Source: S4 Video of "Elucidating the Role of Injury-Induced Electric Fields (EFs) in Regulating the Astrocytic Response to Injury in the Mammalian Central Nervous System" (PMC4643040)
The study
The authors grow purified rat cortical astrocytes (from postnatal day 2 cortex) on fibronectin-coated glass in a thin chamber, pass a constant direct current through the medium to make an electric field of known strength, and film or stain the cells to test whether the field affects their behaviour.

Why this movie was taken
It is one of a set of four at 0, 4, 40 and 400 mV/mm; this one is 400 mV/mm, a strength chosen to match values measured in injured, regenerating tissues of non-mammalian vertebrates. Single panel, differential interference contrast (DIC, transmitted light, grey), 20x objective, no fluorescent marker. The cathode (-) is marked at the top centre and the anode (+) at the bottom centre, so the field axis is vertical. Clock at top left in hours:minutes from field onset: -00:30 to 12:00, one image every 3 min, 251 frames; the field is switched on at 00:00, so the first 30 min are baseline. Scale bar (bottom right) 20 µm.

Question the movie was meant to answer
What do the astrocytes do before and after the field is switched on, and does anything about their behaviour change over the 12 h?

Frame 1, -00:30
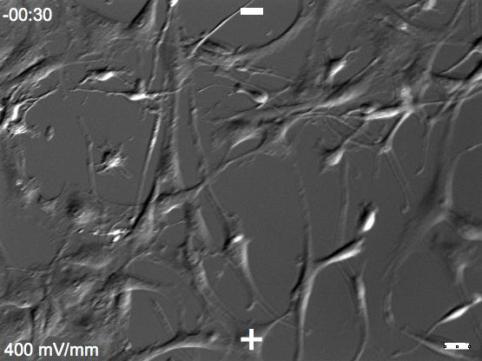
Cortical astrocytes spread on fibronectin by gripping it through integrins, and their actin, microtubules and intermediate filaments shape broad lamellae and long processes. In the brain such cells tile the tissue, buffer ions and transmitters, and after injury become reactive, dividing, extending processes and sometimes migrating. The experiment asks whether an injury-scale field can steer or trigger any of this. At 400 mV/mm, a 100 µm cell lying along the field would have about 40 mV between its ends, which could bias channels or charged surface proteins, though which sensor acts is unknown here.

The field is still off, so this frame sets the baseline. The astrocytes form an open, subconfluent network: thin sheets overlap in places, while slender processes of 100 µm or so cross bare substrate and touch neighbours. Cell bodies and processes point many ways, but several long processes already lie along the future field axis, so later alignment must be judged against this. Compact, thick bodies with few processes sit among the flat cells; they are probably less-spread astrocytes, or possibly contaminating glial progenitors, which DIC cannot tell apart. Free space leaves room to move, but a single frame cannot show motility or division.

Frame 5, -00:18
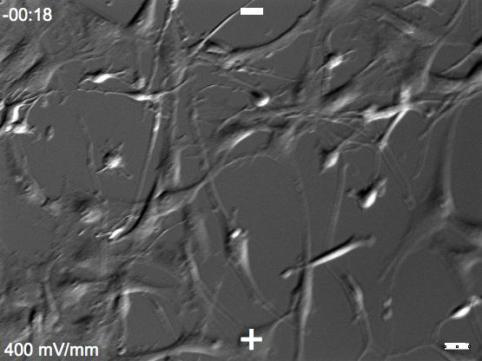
Even without a field these cells are motile, and the compact ones move most. Near the middle of the open area, a compact cell and a spindle-shaped neighbour briefly connect end to end, then part by -00:21. The compact body shifts about 15 µm toward the future cathode and pushes out short protrusions, while the spindle cell sends a blunt-tipped process across a long neighbouring process, roughly the opposite way. This could be contact repulsion, in which touching triggers local retraction and new actin-driven protrusion elsewhere, or late separation of two daughter cells; no division was seen, so I can't decide.

Probably actin polymerises at the tips while myosin pulls the bodies along and adhesions let go behind. Near the anode side, a swelling on a thin process changes shape slightly, perhaps cargo or a local thickening, though the soft focus hides whether the process is continuous. The flat, spread astrocytes largely hold their place. Movement toward the cathode alone therefore won't prove guidance; a shared bias after switch-on would be needed.

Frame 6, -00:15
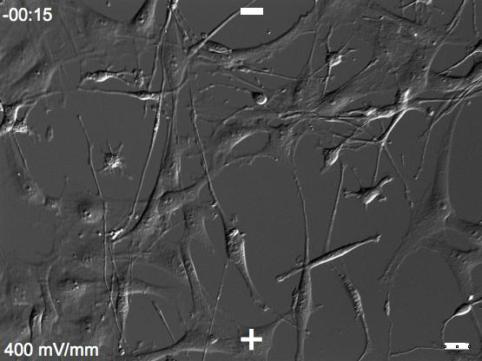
With the field still off, the compact and spindle-shaped cells keep remodelling their edges while the flat astrocytes stay anchored. The compact cell in the open area keeps its body almost in place but pushes one arm about 5 µm further out, with several short arms now pointing in different directions. The spindle cell reaches slightly further at both blunt tips across the long process beneath it, so it is probably stretching, with actin-driven protrusion at two opposing ends and no settled front. Much of the apparent change, however, is sharper focus, which reveals nuclei in the spread cells and fine processes that were already there, so I would trust only these small tip advances.

Near the anode side, the sharper view shows the swelling sitting on a continuous thin process. The baseline is therefore local, multidirectional probing, with no shared movement along the future field axis over this interval.

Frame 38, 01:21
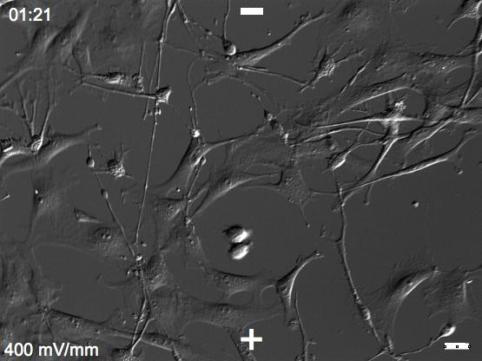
Within 81 min of field onset the flat astrocytes begin a slow shared drift toward the anode, while a division and the loss of some parallel processes reshape the open area. In the baseline, cells shifted equally toward either pole; between 00:33 and 01:21 about 70% of trackable cell features move toward the anode and 10% toward the cathode, averaging about 7 µm/h. The displacement is still only some 5 µm, so it is a bias within continued local movement. Probably protrusion or adhesion now differs between the two faces of each cell.

The thick elongated cell in the central open area stays stretched until 00:48, rounds up by 00:57 and cleaves at 01:06–01:09. It has probably disassembled its adhesions and stiffened its actomyosin cortex for mitosis. The daughters lie roughly along the field axis, close to the parent's long axis, so the field need not have set their orientation, and one division cannot show that it triggered mitosis.

The compact cell, star-shaped at -00:15, had already stretched across the future field axis by -00:09, and only lengthens further by 00:18; its turn therefore preceded the field. A nearby long process along the field is lost by 00:33, and a flat astrocyte on that side withdraws its cathode-facing process, but other long parallel processes persist.

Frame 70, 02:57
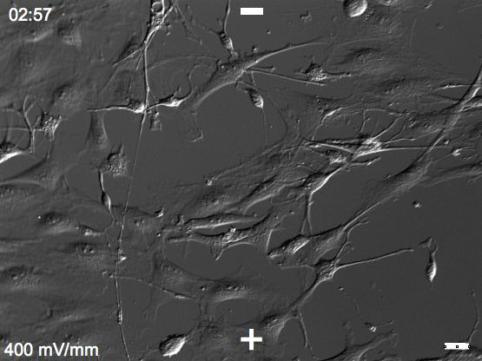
The astrocytes are reorganising across the field while the flat sheet keeps moving toward the anode. The two daughters flatten and regrow processes within 15 min of 01:21, and although they divided roughly along the field, their new arms run mainly across it. Beside them, a cell on a long field-parallel process becomes star-shaped by 02:24 with transverse arms; its cathode-facing link thins, then is lost by 02:42, while one sideways arm grows to about 60 µm. Many flat astrocytes also become elongated across the field, so a culture that started with no transverse preference now has a clear one. Probably actin and microtubules are stabilised in transverse arms while parallel ones retract, reducing the voltage across each cell; neighbours guiding one another could contribute.

Most tracked features advance toward the anode, about 11 µm on average in this interval, and one flat cell's nucleus travels about 40 µm that way, while debris on the bare glass stays put, so the cells themselves are moving. They travel roughly at right angles to their new long axis. Two compact teardrop cells instead shift about 40–50 µm toward the cathode, perhaps because they are a different cell type. Oblique bundles and one long parallel process persist, so alignment is incomplete.

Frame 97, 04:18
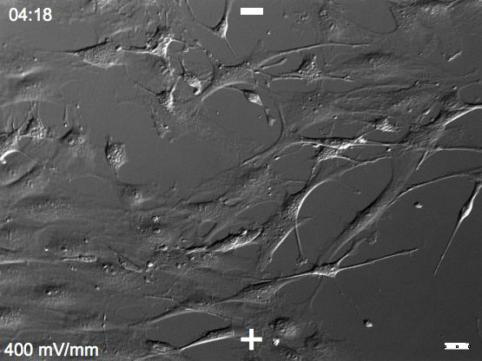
The culture is now losing its strongest field-parallel connection, and transverse order is spreading. The long process that had resisted realignment thins and beads by 03:12–03:24, then its anode-side length breaks up and is gone by 03:51. Its thick cathode-side part lasts longer, collapsing only between 03:51 and 04:18 into a star-shaped cell with a sideways arm. Probably its microtubules and adhesions failed first in the thin stretch, after which actomyosin pulled in the rest. Near the anode, a compact cell that is round from about 03:03 to 03:12 respreads across the field from 03:18 without visibly dividing, so detachment gives a cell a chance to choose a new axis. Concave lamella edges strung between attachments suggest strong contractile tension, which may also help neighbours align.

The flat sheet continues toward the anode at about 5 µm/h, while one small spindle cell goes the other way, travelling about 50 µm toward the cathode and staying nearly field-parallel. Direction therefore seems to depend on cell type or state: oligodendrocyte progenitors, one possible identity for small motile cells, move toward the cathode in a field of this strength (PMC5133942). Oblique bundles also persist, so alignment remains incomplete.

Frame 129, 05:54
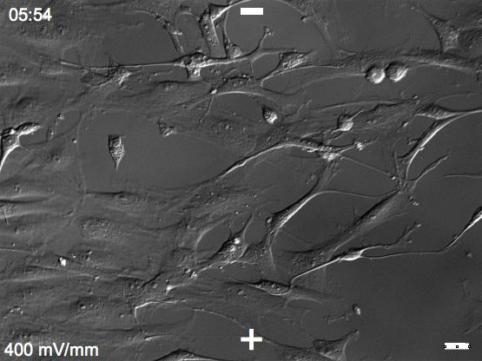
Realignment now involves whole cell bodies as well as processes, and dividing cells join it. Beside the open clearing, a flat astrocyte moves its nucleus at least 60 µm diagonally toward the anode over the interval, while its broad triangular lamella narrows into an oblique ridge. Probably actomyosin draws in its cathode-facing part as new adhesions form ahead. The spindle cell that stayed nearly field-parallel also gives way: around 05:39 its anode-facing end meets a neighbour's transverse process, and by 05:54 a thin sideways link joins them. Contact with an already aligned neighbour may therefore stabilise transverse arms.

Two cells divide near the cathode. One is round by 04:27 and cleaves at about 04:36 into daughters set mainly across the field, which are spreading again by 04:51; the other rounds by 05:39 and is two daughters by 05:54, also side by side across the field. Division planes in other cells often follow prior cell shape and adhesion, so the field's influence could be indirect.

The sheet keeps advancing toward the anode at about 5 µm/h, whereas the clearing's compact cell stays put and field-parallel. Oblique bundles persist, so neither alignment nor migration is uniform.

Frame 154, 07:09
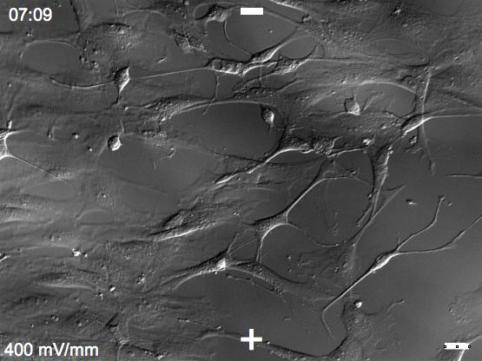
The astrocyte network holds its transverse order by trial and pruning while the sheet moves toward the anode. The two daughters spread within 12 minutes into a thin ridge across the field; because they were already side by side on a transverse bundle, neighbours and adhesive tracks may have guided them as much as the field. Near the anode, a star-shaped cell broadens into two sideways arms with concave edges, as expected if its contractile cortex pulls between fixed adhesions. A long oblique process that grows from about 06:06 is gone by 07:09, suggesting that misaligned extensions can form but are poorly maintained. The clearing's compact cell also loses its field-parallel shape by withdrawing its anode-facing tail.

Two cells run against the transverse trend: one near the cathode extends a process roughly 80 µm toward the anode, crossing the transverse bundle, and a spindle cell near the anode turns more oblique. The field therefore probably biases process stability without forbidding parallel growth. Migration is more uniform than alignment: about 80% of trackable features now move toward the anode, averaging 6 µm/h.

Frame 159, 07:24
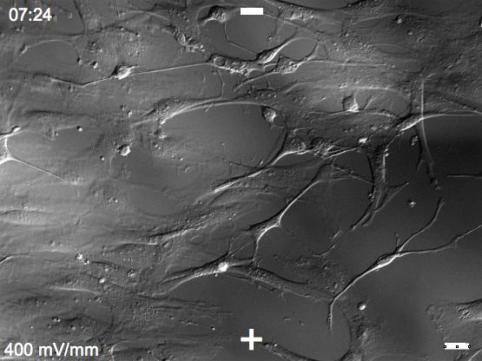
Misaligned contacts are failing abruptly while one compact cell swings into the transverse network. Between 07:12 and 07:15, the oblique link joining the large anode-directed process in the clearing to a spread astrocyte parts, and its ends draw back to both sides. Such fast recoil suggests the link was under actomyosin tension and an adhesion or cell contact gave way; field-weakened attachment and ordinary pulling between cells could both explain it. The large process itself persists.

Near the cathode, a compact cell lying along the field turns its body sideways within about six minutes and lines up with thin transverse processes already running from it, so tension along them could be pulling it round. Its neighbour loses its cathode-facing tail, rounds and shifts about 10 µm.

Parallel growth continues too: the process crossing the bundle pushes its tip another 15 µm or so toward the anode. Meanwhile the oblique spindle cell shortens its anode-facing arm, so pruning remains selective and local.

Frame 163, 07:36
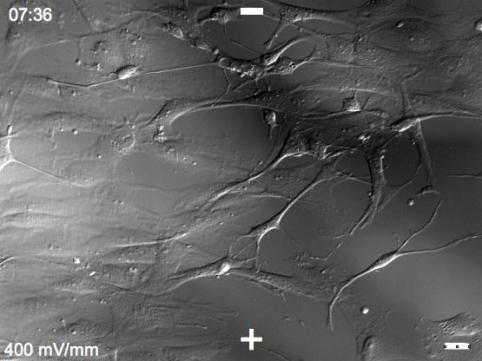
The culture still probes along the field while reshaping those extensions locally. The anode-directed process that crosses the transverse bundle stops advancing. Between 07:30 and 07:36 its cathode-side part loses its sharp ridge and shifts roughly 14 µm sideways, while the anode side looks thicker and its tip splays into a small transverse foot. Probably a cathode-side attachment slipped, letting tension redistribute the cell toward its newer adhesions; flattening onto the sheet beneath could also dull the ridge. The sideways foot may be the start of a turn.

The compact cell hanging from the ridge at the clearing's edge does the reverse, pushing out an anode-facing tail about 10 µm long from around 07:30. It had drawn in a longer tail of the same direction between 04:54 and 05:42, so loss of a parallel extension is not permanent.

Near the cathode, the recently turned cell smooths into a lens along its transverse process and holds that axis, whereas its rounded neighbour loses height, probably respreading, though focus contributes. The larger network barely changes, suggesting that established transverse contacts are the more stable state.

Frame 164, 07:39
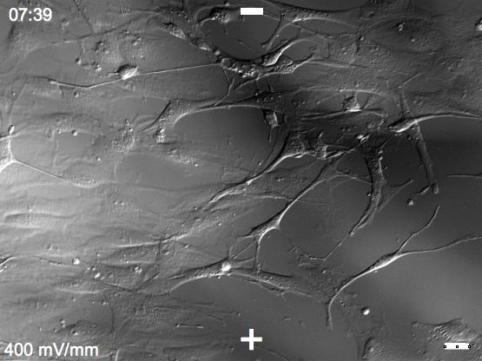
Over these three minutes the transverse network mostly holds still. The flat astrocytes keep their broad, sideways-running ridges, and the star-shaped cell beside them keeps its straight, slender process. Granules around their nuclei look crisper mainly because focus has shifted, so I would not read new vesicle traffic or spreading into that. Established adhesions probably balance actomyosin tension here, making aligned arms stable over minutes.

Remodelling stays at a few tips. The anode-directed process that crosses the transverse bundle keeps its small sideways foot and gains a more compact end, but does not advance. That fits a stalled tip, although a turn is still unproven. The oblique spindle cell's cathode-facing arm shortens by about 3–4 µm, while its long sideways arm stays put, a small change compatible with selective pruning.

Near the cathode, the lens-shaped cell becomes slightly more compact without leaving its transverse process, so its shape is still adjusting although its axis holds.

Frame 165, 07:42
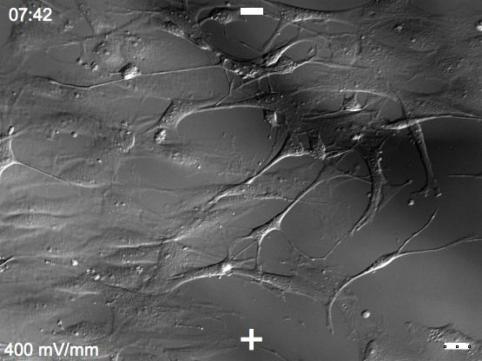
The transverse network holds while the misaligned cells keep remodelling at their ends. In the anode-directed process that crosses the bundle, the cathode-facing part now curves into a sideways ridge, and the short oblique branch seen there at 07:39 is no longer distinct. This supports the earlier idea of a slipping cathode-side attachment, with tension pulling that end toward adhesions across the field. At the other end, the foot splays to both sides without advancing, so its actin is probably still probing and has not settled on a turn.

The oblique spindle cell's cathode-facing arm shortens by another 3 µm or so, but its anode-facing tip edges out by a similar amount, so the cell may be shifting rather than simply losing parallel arms. The new anode-facing tail of the clearing's compact cell thins to a faint, beaded thread, as expected for a weakly anchored extension, but is not fully withdrawn. Among the flat astrocytes, sharper nuclear outlines reflect focus, not reshaping.

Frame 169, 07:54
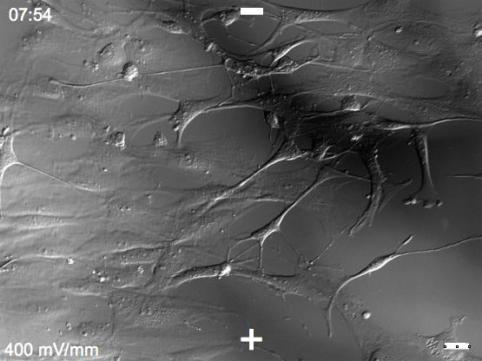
A contact between two misaligned extensions probably sets off fast retraction. The splayed foot of the anode-directed process and the cathode-facing arm of the oblique spindle cell close to a few micrometres, perhaps touching, around 07:45. The arm then pulls back about 25 µm by 07:54, roughly 3 µm/min, and ends blunt. Contact-induced repulsion, with local actin collapse and myosin-driven withdrawal, fits this timing, but poor stability along the field could contribute. Since the spindle body and its anode-facing tip barely move, my suggestion that the cell was shifting is weakened: it is mainly losing that arm, while the sideways arm stays.

The foot does not retract. It edges about 7 µm toward the anode and broadens across the field, while the process's cathode-side ridge beyond the bundle flattens or withdraws, leaving a straight, probably tensed shaft.

Beside the clearing, a flat astrocyte's edge gains a short anode-facing spur, so parallel probing continues within an otherwise stable transverse network.

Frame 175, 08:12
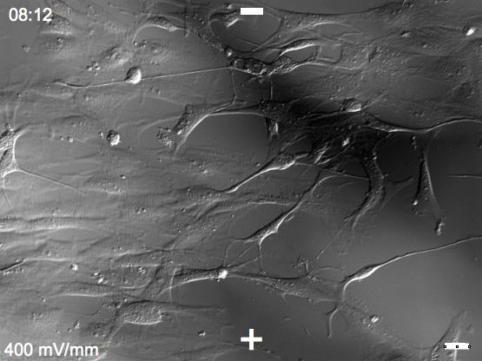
The misaligned cells are still being pruned, but one parallel process now breaks the rule. The oblique spindle cell absorbs the rest of its cathode-facing arm by about 08:06, its body shifts roughly 10 µm toward its anode-facing end, and its sideways arm is kept. The anode-facing tail forks without its tip advancing, so actin is probably probing while myosin hauls the body forward.

The anode-directed process does not turn: from about 08:00 its splayed foot resolves into one leading tip that gains some 20 µm toward the anode, leaving a thin side strand behind. That weakens my reading of the foot as the start of a transverse turn; with the spindle arm gone, the way ahead may simply be clear.

Beside the round clearing, an oblique astrocyte process loses roughly 20 µm of its far end and now bends into a transverse ridge, consistent with tension pulling it toward adhesions across the field. The surrounding transverse sheet mostly holds.

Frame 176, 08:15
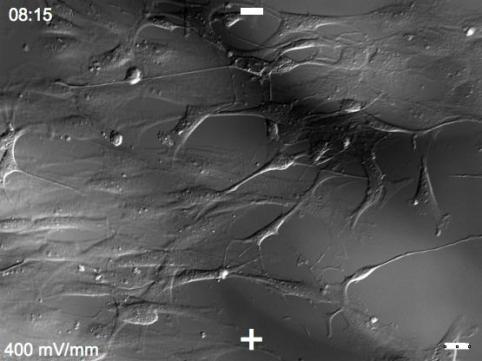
The anode-directed process that crosses the bundle begins to let go behind its tip. Between 08:12 and 08:15 the cathode-side end of its shaft comes away from the transverse ridge, draws in by about 15 µm and leaves a short remnant near the bundle, while its rounded tip turns irregular and edges only a few micrometres further toward the anode. Probably its rear adhesions have failed under actomyosin tension while actin still probes at the front.

Near the anode, a compact astrocyte's outline thickens as one end draws in about 5 µm, more than sharper focus would explain. This could be ordinary contraction or the start of mitotic rounding; one frame cannot decide. The aligned sheet otherwise holds, and the star-shaped cell at its edge keeps its concave border and its long, taut, slightly oblique process.

The spindle cell keeps its sideways arm, while the shorter side of its forked tail becomes harder to see, perhaps through selection of one branch. One round cell lying on the sheet shifts about 3 µm sideways, while another on a thin process stays put; the first is probably only loosely attached.

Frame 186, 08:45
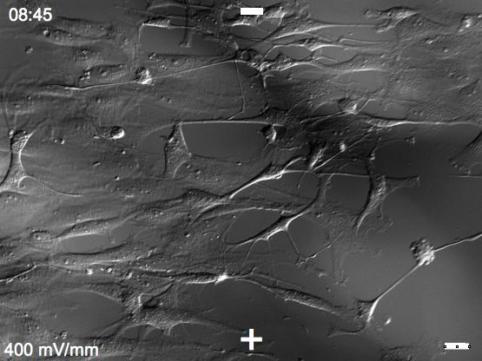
Mitosis and a sudden retraction both reorganise cells near the anode. The compact astrocyte there, which had begun drawing in its edges, is round by 08:21–08:24 and cleaves at about 08:30 into two daughters set obliquely but more across the field than along it; they are already flattening by 08:45.

The anode-directed process crossing the bundle, the main exception to pruning, collapses by 08:18, three minutes after its cathode-side end came free, into a lumpy mass near its former tip. Actomyosin probably pulled the rest forward; the lumps could be retraction blebs or early apoptosis. The mass then shifts some 30 µm, mostly toward the anode, and settles on the spindle cell's sideways arm.

That spindle cell moves its body about 30 µm toward the anode, absorbing its tail and leaving the arm taut and more oblique. The flat sheet shares the direction but moves far less, about 3 µm in these 30 minutes. At the open clearing, a flat astrocyte's curved edge tightens into a straight transverse ridge, but its adjoining edge narrows nearly parallel to the field, so alignment remains uneven.

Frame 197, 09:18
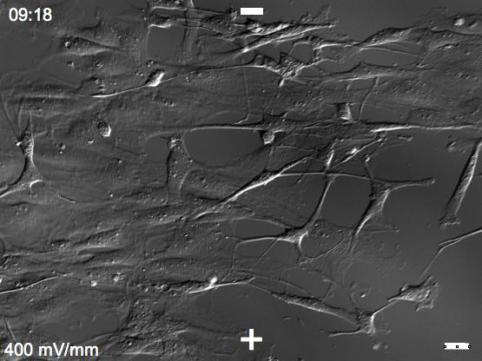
The mass I suspected of early apoptosis turns out to be a living, motile cell, so retraction is the better explanation for its lumps. It stretches along the field to about 45 µm around 09:00, loses its cathode-facing end by 09:06, and moves some 30 µm toward the anode, spreading a ragged lamella by 09:18. Probably actin probing tests the parallel axis before myosin withdraws a weakly held end. The arm it sits on bends and thins on its far side as the cell moves, implying strong traction.

Transverse order still coexists with parallel growth. At the clearing's far margin, an elongated cell advances its anode-facing tip roughly 45 µm and ends in a splayed foot, while the branched astrocyte draws its body closer to the anode and straightens its cathode-facing process. Tension may therefore hold some parallel arms as well as transverse ones.

The recent daughters flatten into the anode-side sheet, restoring adhesion, but focus blurs their axis. These movements fit the wider culture, in which more than 80% of trackable features now travel toward the anode and few toward the cathode, at about 8 µm/h. Attached neighbours probably pull one another along, so the bias belongs partly to the sheet and not to each cell alone.

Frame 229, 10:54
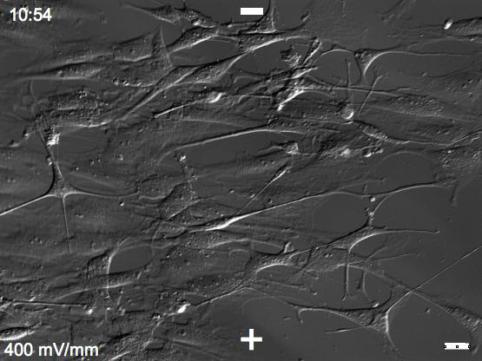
The astrocytes reach their strongest transverse order late in the exposure, as field-parallel arms keep failing and the sheet keeps moving toward the anode. The star-shaped astrocyte in the clearing thins its long cathode-facing process, then loses it between 10:39 and 10:54, leaving a body and arms mostly across the field. Probably its adhesions weakened until actomyosin tension drew the rest in. The compact cell hanging from the transverse ridge changes sooner, spreading sideways by 09:51 and holding that axis.

The ragged motile cell releases the spindle cell's arm by 09:33 and crawls another 45 µm or so toward the anode before leaving view. The arm then straightens, supporting the earlier inference that this cell was pulling on it. The elongated cell at the far margin also advances toward the anode, ending oblique. The flat cells go the same way more slowly: tracked features shift about 11 µm on average, over 80% toward the anode.

New anode-facing arms still grow from the clearing's branched cell, a gap opens beside a parallel edge in the anode-side sheet, and cathode-side bundles look more oblique. Alignment is therefore a maintained bias, and the shared direction holds even where single arms do not align.

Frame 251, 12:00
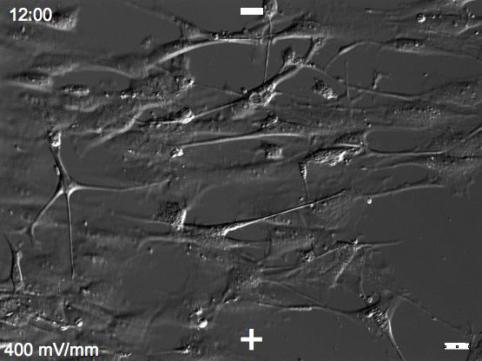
At the end of the exposure the astrocytes still favour the transverse axis but keep breaking and remaking contacts. A gap in the anode-side sheet opens abruptly at 11:00–11:03 and reaches roughly 90 µm across, and on its cathode side a spread cell lets go and condenses into a compact body by 11:06. Adhesions probably failed under contractile tension. The anode-side star-shaped astrocyte withdraws most of its long oblique process by 11:27, at about 3 µm/min, and the branched cell loses its cathode-facing link by 11:15.

Cathode-side oblique bundles pull apart, one becoming a more transverse arch, another staying oblique. The other star-shaped astrocyte opposes the trend: its anode-facing arm grows about 20 µm and thickens, while one sideways arm lets go and swings toward the anode around 11:48. Thin parallel links also form between transverse ridges.

The sheet is still moving toward the anode, now more slowly at about 4 µm/h. Over 12 h the network therefore shows a leaky transverse bias combined with a slow shared migration toward the anode. The field probably shifts the balance of protrusion and adhesion around each cell, although neighbour guidance and crowding could amplify both effects.

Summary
Astrocytes hold their shape by balancing integrin adhesion and microtubule support against actomyosin tension, so an arm probably lasts only while its attachments bear the pull. Before the field (-00:30 to 00:00), the cells form an open network with many axes, slightly favouring the future field axis. Compact cells probe in several directions while flat cells show no net movement. Within the first hour after switch-on, the flat cells start drifting toward the anode, and this continues to 12:00 at about 4–8 µm/h. Some field-parallel processes are lost by 00:33, transverse arms and bodies become common by 02:57, and the strongest parallel connection collapses between 03:12 and 04:18. Transverse order rises steeply to about 04:30–06:00, then only slowly, peaking near 10:00–11:00. Cells keep testing other axes: one anode-directed process grows until about 08:12, then collapses by 08:18. Four divisions are clear (about 01:09, 04:36, 05:54 and 08:30), and daughters respread into the network. Alignment therefore appears to be maintained by continual growth, contact and pruning inside a slowly migrating sheet, perhaps because the field changes adhesion or cytoskeletal stability.

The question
Behaviour changes in two ways. First, variously oriented astrocytes become elongated mainly across the field: on a scale where 0 is no preference and 1 is fully transverse, order goes from about -0.1 at baseline to 0.3 at 02:57, 0.4 at 04:18 and about 0.6 by 10:54. No comparable rise appears in the 0, 4 or 40 mV/mm films. Second, the cells migrate together toward the anode, roughly broadside to their long axis. In each 3 h period about 75–90% of features that could be followed moved more than 5 µm toward the anode and at most about 10% toward the cathode, typically by 15–20 µm. Debris on the bare glass stayed put, so this is not stage drift, and baseline and 0 mV/mm cells show no such bias. Some small compact or spindle cells moved toward the cathode or stayed put.

The cause is less certain. The 40 mV/mm film has a similar anodal drift, but part of it precedes switch-on and it has a sideways component, so free space or pulling within the sheet may contribute. There is one film per strength, the starting densities differ, and the baseline is only 30 minutes. Divisions occur, but this movie cannot show that the field raises their rate. In other work, astrocytes derived from neural precursors also aligned across a direct-current field, but without directed migration over 6 h (PMC3166127).

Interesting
1. Alignment may come from selective survival of arms as much as from turning. Parallel arms form but often fail (03:12–04:18, 08:18, 10:39–10:54), though some persist. I am moderately confident. Measuring growth and lifetime by angle at each field strength, with myosin inhibition and labelled adhesions, would test it.

2. Flat astrocytes lie across the field yet move along it, so their long axis does not set their direction. Perhaps the anode-facing side protrudes more or the cathode-facing side holds less. I am confident of the movement and unsure of the mechanism. Reversing the field, and testing isolated cells against sheets, would separate guidance from pulling by neighbours.

3. Small compact and spindle cells may respond differently: two teardrop cells before 02:57 and a spindle cell before 04:18 move toward the cathode while the sheet goes the other way. They could be oligodendrocyte progenitors, which move toward the cathode at 400 mV/mm (PMC5133942), or weakly spread astrocytes. My confidence is low. Tracking followed by GFAP, NG2 and Iba1 staining would separate these.

4. Mitosis may let a cell reset its axis. The pair cleaving at about 01:09 divides roughly along the field, yet its new arms run mainly across it by 02:57; the three later pairs are set more across it from the start. My confidence is low, as few cells divide and neighbours may guide them. Comparing axes before and after many isolated divisions, with and without field, would test it.

